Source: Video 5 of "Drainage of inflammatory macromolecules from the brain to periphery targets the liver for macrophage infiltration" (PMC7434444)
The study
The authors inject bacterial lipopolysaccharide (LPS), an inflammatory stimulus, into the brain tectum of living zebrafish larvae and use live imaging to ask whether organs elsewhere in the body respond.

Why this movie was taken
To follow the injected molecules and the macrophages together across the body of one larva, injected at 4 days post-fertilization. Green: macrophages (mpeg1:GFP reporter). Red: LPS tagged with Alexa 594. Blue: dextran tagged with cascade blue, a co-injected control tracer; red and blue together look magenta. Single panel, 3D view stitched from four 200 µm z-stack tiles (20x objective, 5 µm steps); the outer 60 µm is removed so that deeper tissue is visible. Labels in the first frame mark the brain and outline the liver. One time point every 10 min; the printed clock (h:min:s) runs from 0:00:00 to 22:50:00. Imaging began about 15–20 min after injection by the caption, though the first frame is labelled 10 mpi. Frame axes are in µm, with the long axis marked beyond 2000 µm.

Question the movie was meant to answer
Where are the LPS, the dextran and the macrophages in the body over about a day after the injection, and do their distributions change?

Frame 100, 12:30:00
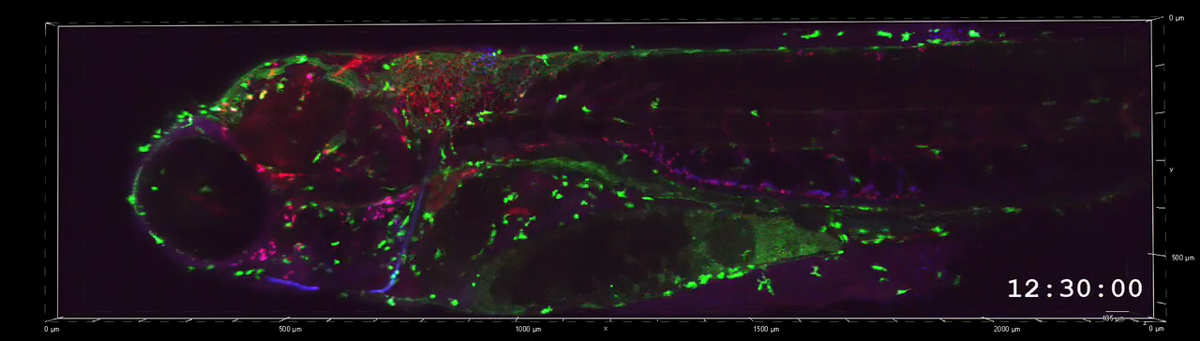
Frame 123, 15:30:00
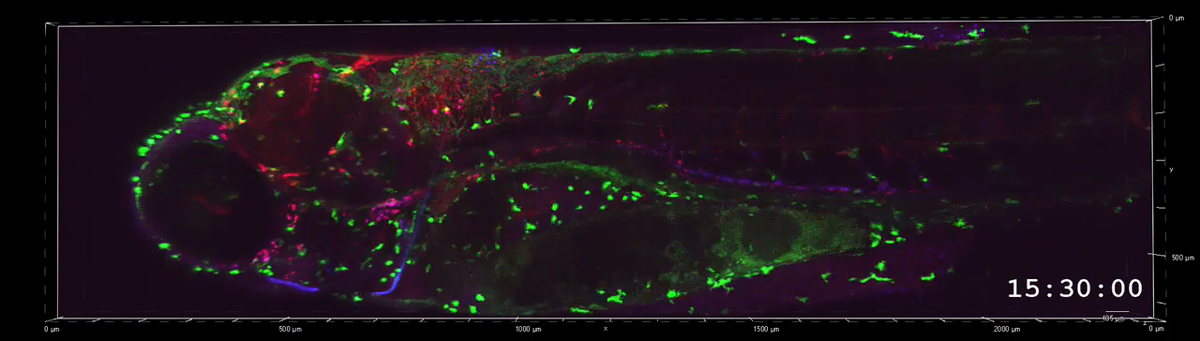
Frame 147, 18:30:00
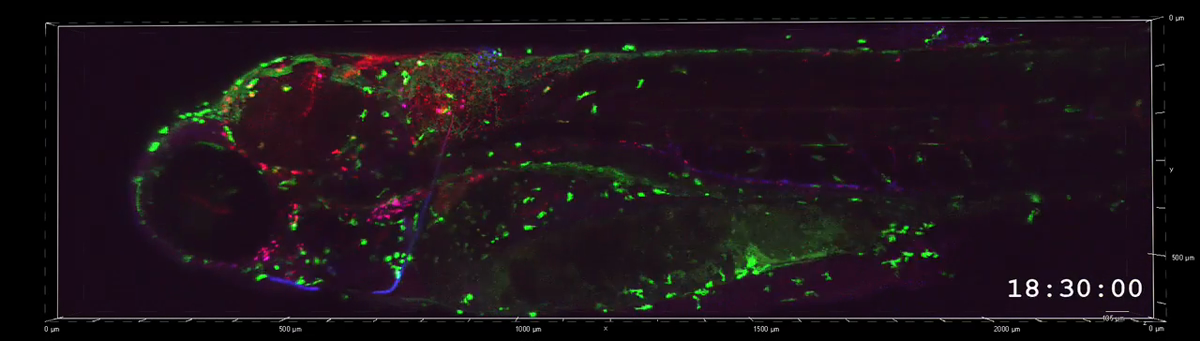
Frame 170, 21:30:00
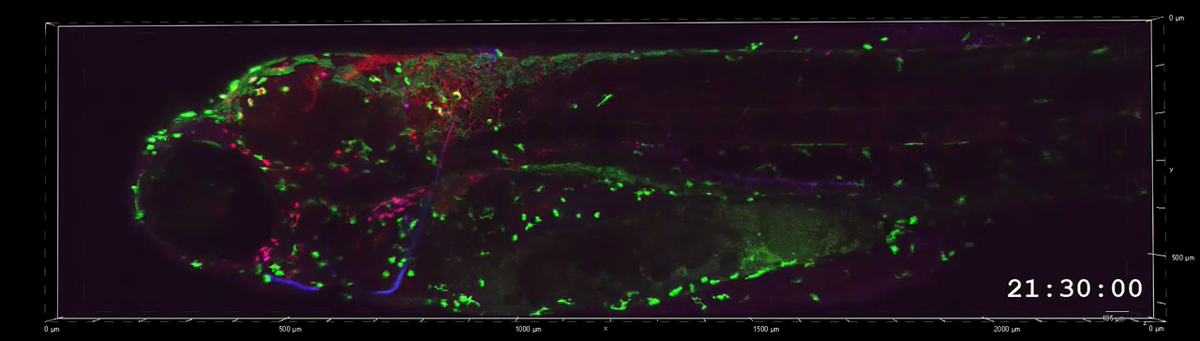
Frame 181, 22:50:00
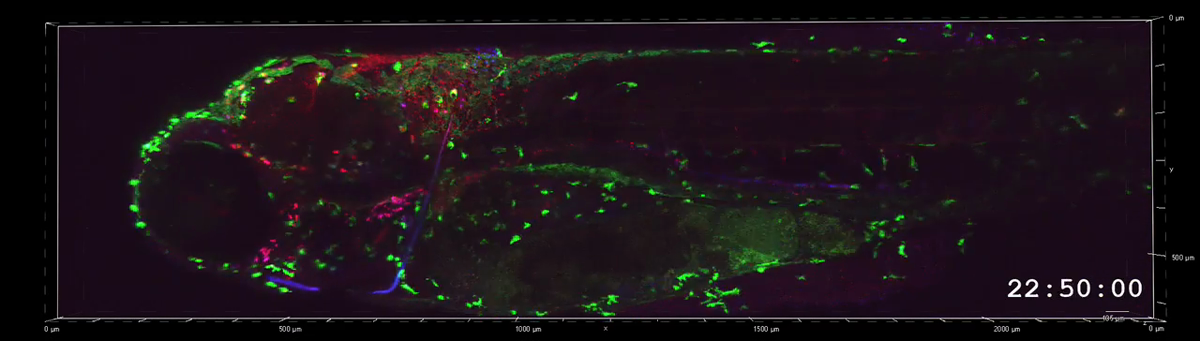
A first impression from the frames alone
Fixed, mpeg1-negative hindbrain bodies seem to lose LPS one by one while keeping dextran. Seen: several rounded bodies holding both tracers stay at nearly the same relative positions for about 12 h. By about 18:30 the front one and a rear one have become dextran-dominated, while a central pair a few cell widths away stays LPS-rich. Inference: individual cells handle the two molecules differently, resembling the LPS loss in the cardinal vein but at single-cell scale. Uniform bleaching or whole-field focus drift should not split such close neighbours. Identity is unknown: mural or lymphatic endothelial cells, glia, neurons and dying cells are all possible. The notes describe only granules here.

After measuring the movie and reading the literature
Some stationary hindbrain bodies lose LPS, keep dextran
In one zebrafish larva, four of six stationary, macrophage-marker-negative bodies beside the hindbrain lost the red label of injected LPS while keeping the co-injected blue dextran, and the other two lost both about equally; the cause is untested.

The decisive tests for this claim (raw stacks, a lymphatic reporter, swapped dyes, a second fish with both tracers) cannot be run on the available files. One test that could be run went partly against it: the raw red/blue change of all six bodies lies inside the 95% range of 278 random co-moving hindbrain spots, although that null is made mostly of dim granules. The cause is therefore untested.

What is seen is narrower. When LPS and dextran are injected into the larval brain, certain cells along its edge take both in. Six rounded bodies beside the hindbrain hold both labels, show no macrophage GFP above surround, and after ~11 h barely move relative to one another.

Red falls in 6 of 6 over roughly the last nine hours, gradually and together, so 'one by one' is wrong. Measured against each body's own surround, red/blue falls in 4 of 6, by 7-13% per hour, because blue is kept or rises; in 2 of 6 both colours fade and the ratio is flat (unique time points only). The clearest is the upper-front body: red down ~61%, blue unchanged. In the front body part of the shift is a blue increase as a streak rounds up. The supposed LPS-rich central pair is split.

Elsewhere in the head only 2 of 26 matched two-colour spots fall by about 0.2 log units or more, while 11 rise, and bright facial-region spots keep red as blue fades. Uniform bleaching of the red dye therefore does not explain the four. Depth change and overlap with red granules in a clipped, compressed 3D render remain about as likely as biology.

The likeliest identity, inferred, is brain lymphatic endothelial cells: the source paper shows LPS in mrc1a+, mpeg1- 'blec' in such positions and labels them in Video 7. These cells take in 10 kDa dextran and turn over protein cargo within hours (PMC5457137). Losing one cargo while a poorly digested polymer remains would be ordinary scavenging. I found no per-cell LPS/dextran retention in the source figures and passages read, nor a matching report in my searches.

Verdict: a single-fish lead in 4 of 6 bodies, a new case of a known kind at most. Stable depth in raw stacks and the same molecule being lost after a dye swap would support it; the opposite would end it.

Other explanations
1. Depth, overlap and rendering (~40%). For: fixed 60 µm clip, ~40 px tissue shift, red granules over or under the bodies, local red background changes by the central pair, a rod that seems by eye to lengthen into the field (profile too noisy), and the broad field null that contains all six raw changes. Against: spacings are stable; red down with blue flat or up in 4 of 6 is not what one depth change would give; surround subtraction at three apertures keeps the split except rear upper in the smallest.
2. Uniform red bleaching as sole cause (~8%). For: red falls in 6 of 6. Against: 11 of 26 head spots rise in R/B and only 2 fall by about 0.2 or more; bright facial-region spots keep red and lose blue.
3. More dextran or cell rounding rather than LPS loss (~25% as main cause for the front body). Blue rises at frames ~94-107. Cannot explain upper front, where blue is flat and red falls 61%.
4. Replacement by other cells or transfer to macrophages (~10%). Yellow GFP+ cells touch the central pair and rear bodies; tracks continue through.
5. Neurons, glia or dying cells (~25% as identity): no marker, not excluded.
6. Dye splitting from LPS or dye chemistry: indistinguishable from LPS removal here.

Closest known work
Nearest opened: PMC5457137 (van Lessen 2017, passages): BLECs take up 10 kDa dextran and IgG selectively; photoconverted Kaede cargo is lost within 80 min as new cargo enters; lysosomal degradation concluded. Same: cargo turnover in single stationary brain cells. Left as new: LPS as cargo, two cargos compared in the same bodies over ~9 h, and a split of 4 versus 2 bodies.
PMC7434444 (source, opened): same fish, LPS uptake by BLECs; no retention kinetics or dextran comparison per cell.
PMC8584359 (passages): BLECs take up monomeric, barely oligomeric amyloid; selectivity at uptake, not afterwards.
PMC11561233 (passages): BLECs on ventral hindbrain; dab2 loss lowers dextran and transferrin uptake significantly, avidin and amyloid not; 1 h only.
PMC5423774 (passages): FGPs are mrc1a+ scavengers that become sessile; some migrate to the ventral hindbrain; no LPS kinetics.
PMC13565364 (review; search opening only, not opened).

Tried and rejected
'One by one' LPS loss: rejected, red declines in 6 of 6 together. 'Central pair stays LPS-rich' as a unit: rejected, A flat, B falls. Uniform red bleaching: not sufficient (2 of 26 head spots fall by about 0.2 or more). Test that came out against: raw R/B changes of 6 of 6 bodies lie within the 95% range of 278 random co-moving hindbrain spots. Skin-edge control: unusable, almost no blue. Rod profile as depth gauge: too noisy. Rates assuming 6 frames per hour replaced after 43 repeated frames were found. Liver movies not opened as controls: wrong region.

